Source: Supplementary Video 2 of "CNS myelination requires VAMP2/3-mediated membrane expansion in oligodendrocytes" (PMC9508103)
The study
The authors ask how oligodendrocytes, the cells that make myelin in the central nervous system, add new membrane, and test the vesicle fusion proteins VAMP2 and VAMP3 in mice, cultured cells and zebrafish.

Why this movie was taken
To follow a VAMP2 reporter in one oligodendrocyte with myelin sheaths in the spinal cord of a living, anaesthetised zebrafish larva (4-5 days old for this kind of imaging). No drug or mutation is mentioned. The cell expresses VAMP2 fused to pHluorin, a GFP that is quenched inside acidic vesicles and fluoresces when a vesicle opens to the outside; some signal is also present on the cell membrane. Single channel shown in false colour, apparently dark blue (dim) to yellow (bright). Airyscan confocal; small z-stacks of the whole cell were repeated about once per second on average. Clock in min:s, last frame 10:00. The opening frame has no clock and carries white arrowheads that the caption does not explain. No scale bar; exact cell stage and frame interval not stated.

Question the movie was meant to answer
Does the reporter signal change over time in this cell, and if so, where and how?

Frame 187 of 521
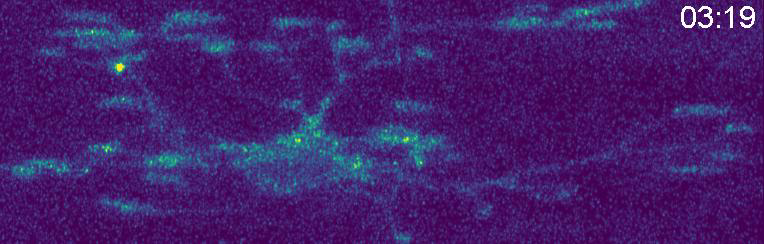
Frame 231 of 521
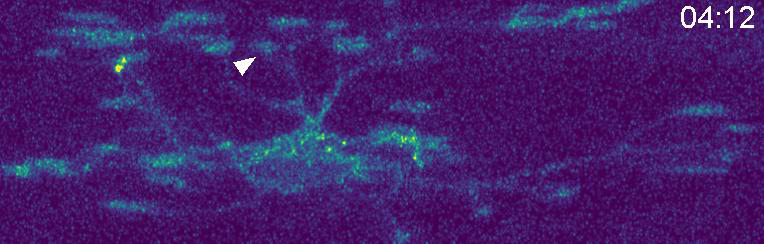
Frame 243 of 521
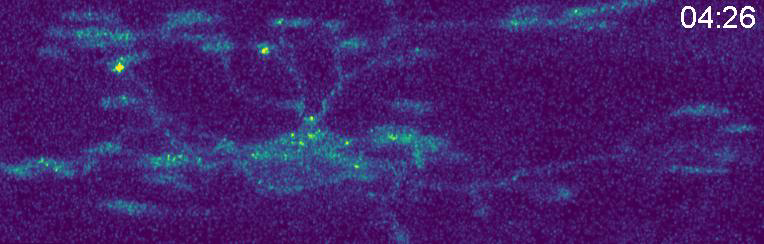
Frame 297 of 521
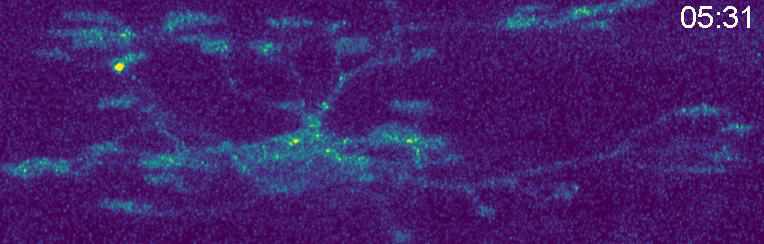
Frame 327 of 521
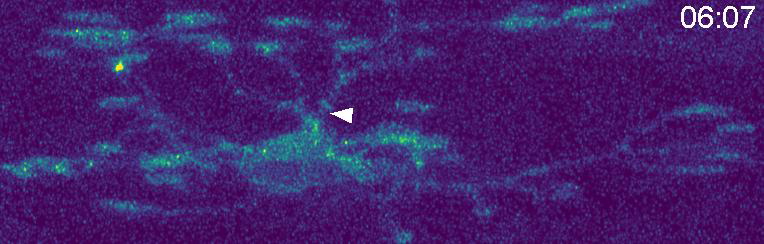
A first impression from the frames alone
Held-then-released exocytosis: compact spots last about 70 s and about 3 min, then collapse within seconds as the adjoining sheath brightens. Seen: spots appear in place at about 03:16 and 04:21. The second stays compact until 05:28 and is nearly gone by 05:31; the first breaks up at 06:12-06:15. On the display scale the adjoining membrane ends about 40% brighter at the second site and about 25% brighter at the first, while neighbouring sheaths barely change. Known: VAMP2-pHluorin brightens when an acidic lumen is neutralised, and persistent fusion events in neurons can hold cargo before delivery (PMC4217495, cited in the notes). Inference: a large compartment opens through a narrow pore, waits, then flattens into the sheath, so opening and membrane delivery are separate, perhaps separately controlled, steps. An organelle that first loses acidity and fuses only later would look similar up to the collapse. Either way, pHluorin onset need not be the moment of membrane addition.

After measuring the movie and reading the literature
Vesicle-like spots pause before spreading into myelin
In one oligodendrocyte in a living fish, two bright vesicle-like spots stayed compact for about 70 seconds and 3 minutes, then partly collapsed within seconds while the sheath beside each one brightened.

What cannot be shown comes first. Whether a pore was open during the hold, and whether membrane area was added, needs an acid pulse, a lumenal cargo or a membrane dye, none of which is here. The light balance can be tested at only one of the two spots, because the centre of the first is clipped throughout. A third held event in the same cell went the other way.

The source paper follows VAMP2-pHluorin, which lights up when its vesicle stops being acidic, and times in vivo events by that onset. In one oligodendrocyte, two spots in short sheaths appear between one frame and the next, with no incoming bright object. They stay compact for about 180 s and 70 s. Both then fall over one to a few frames, while the sheath beside them brightens by 23% and 35%. Ten other structures never changed by more than 11%.

At the second spot the loss and gain nearly match: the whole region changes by -9% of the light that arrived at onset, or -12% after correcting for clipping. That makes movement of reporter into the sheath far likelier than refocusing, bleaching or reacidification. The first spot shows the same pattern without a closed balance.

Several measurements narrow the claim. The collapse is partial: the cores lose only 40% and 54% of their onset gain. About half of the sheath gain at the first site came at onset, and that spot budded transiently. The added light later fades, to 78% and 46% of the onset gain. Slight brightening also reaches the processes. The third held event, about 36 s, loses 58% of its gain with no clear spread, as kiss-and-run would. So 2 of 3 held events deliver.

Delayed full fusion fits best. A pore held open gets about 50%; an organelle that lost acidity first and fused only at the collapse gets about 35% and predicts the same movie. Separate control is untested. Brightening is not area, since surface reporter was bleached beforehand.

Fig. 2d already plots the first spot, ending in a diffuse panel labelled 180 s. The passages read do not discuss the hold or spread, and fusion mode was scored only in culture. VAMP2-pHluorin plateaus ending in either full fusion or kiss-and-run are named classes in developing neurons. This is a new case of that kind: two minute-scale examples in sheaths of one living cell. For those two, onset was not the moment when most of the reporter reached the sheath at the second spot, and only partly so at the first.

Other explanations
1. Organelle loses acidity first and fuses only at the collapse (about 35%). For: compact hold with little leak, and balanced light at spot 2, are what it predicts. Against: needs sudden neutralisation without fusion, for which there is no direct evidence. The movie cannot separate it from a held pore.
2. Kiss-and-run or reacidification (about 5% for these two). Against: the sheath brightens and, at spot 2, total light barely falls. For: it fits the third held event, which loses 58-60% of its gain; later fading at site 2 also allows some retrieval.
3. Focus shift, drift or bleach-correction scaling (under 5%). Against: ten other structures never changed by more than 11%; loss disc beside gain strip. The paper did apply bleach correction.
4. Independent second fusion in the same sheath at the same moment (about 5%). Against: coincident at 2 of 2 spots. At spot 1 the amounts cannot be matched, so it is weaker evidence there.
5. Ball or fold of existing sheath membrane (under 5%). Against: new light appears in the whole box at onset.
6. Enlarged endosome caused by reporter overexpression: affects physiological meaning, not occurrence; raised by reviewers. Open.

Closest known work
Nearest: PMC7427632 (opened), a review describing VAMP2-pHluorin plateaus in developing cortical neurons that end in full fusion (FVFd) or kiss-and-run (KNRd). Same reporter and both outcomes. Left as new: two examples of the first outcome in myelin sheaths of a living animal, minutes long, with a measured sheath gain.
PMC4217495 (opened): persistent receptor exocytosis in neurons; under bafilomycin a plateau then fast decay read as delivery. Similar trace, different cargo and cell; untreated vesicles reacidify.
PMC11190432 (opened): plateau-plus-decay fitting; longer plateaus in mature neurons; oligodendrocytes counted for frequency only in the passages read.
PMC10501449 (opened): fly large secretory vesicles hold pores with restricted membrane mixing; full collapse when stabilisation fails. Same idea, different cell.
PMC9508103 (source, opened): plots the 180 s event without analysing it.

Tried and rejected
Closing the light balance at spot 1 by censored fitting: failed, 11 pixels clipped throughout; the earlier +3% figure there is not a valid balance. The word 'wholesale' was dropped because 46-60% of the core excess stays after collapse. Strict sheath confinement was dropped because of small rises on the processes. Duplicate frames: only the title frames repeat. Global brightening: slow and shared, normalised. Pre-onset rise coincides with arrowheads, not used. Cell-wide step search dominated by arrowheads, null inflated. Fits of ring and box at site 1 not well determined, and the box fit at site 2 failed. Apparent spot width (FWHM 6-8 px) is inflated by clipping and the scale is only estimated from Fig. 2d, so no vesicle size is claimed. Arrow 3: no clear held event in my trace. Arrow 5: no clear conclusion.

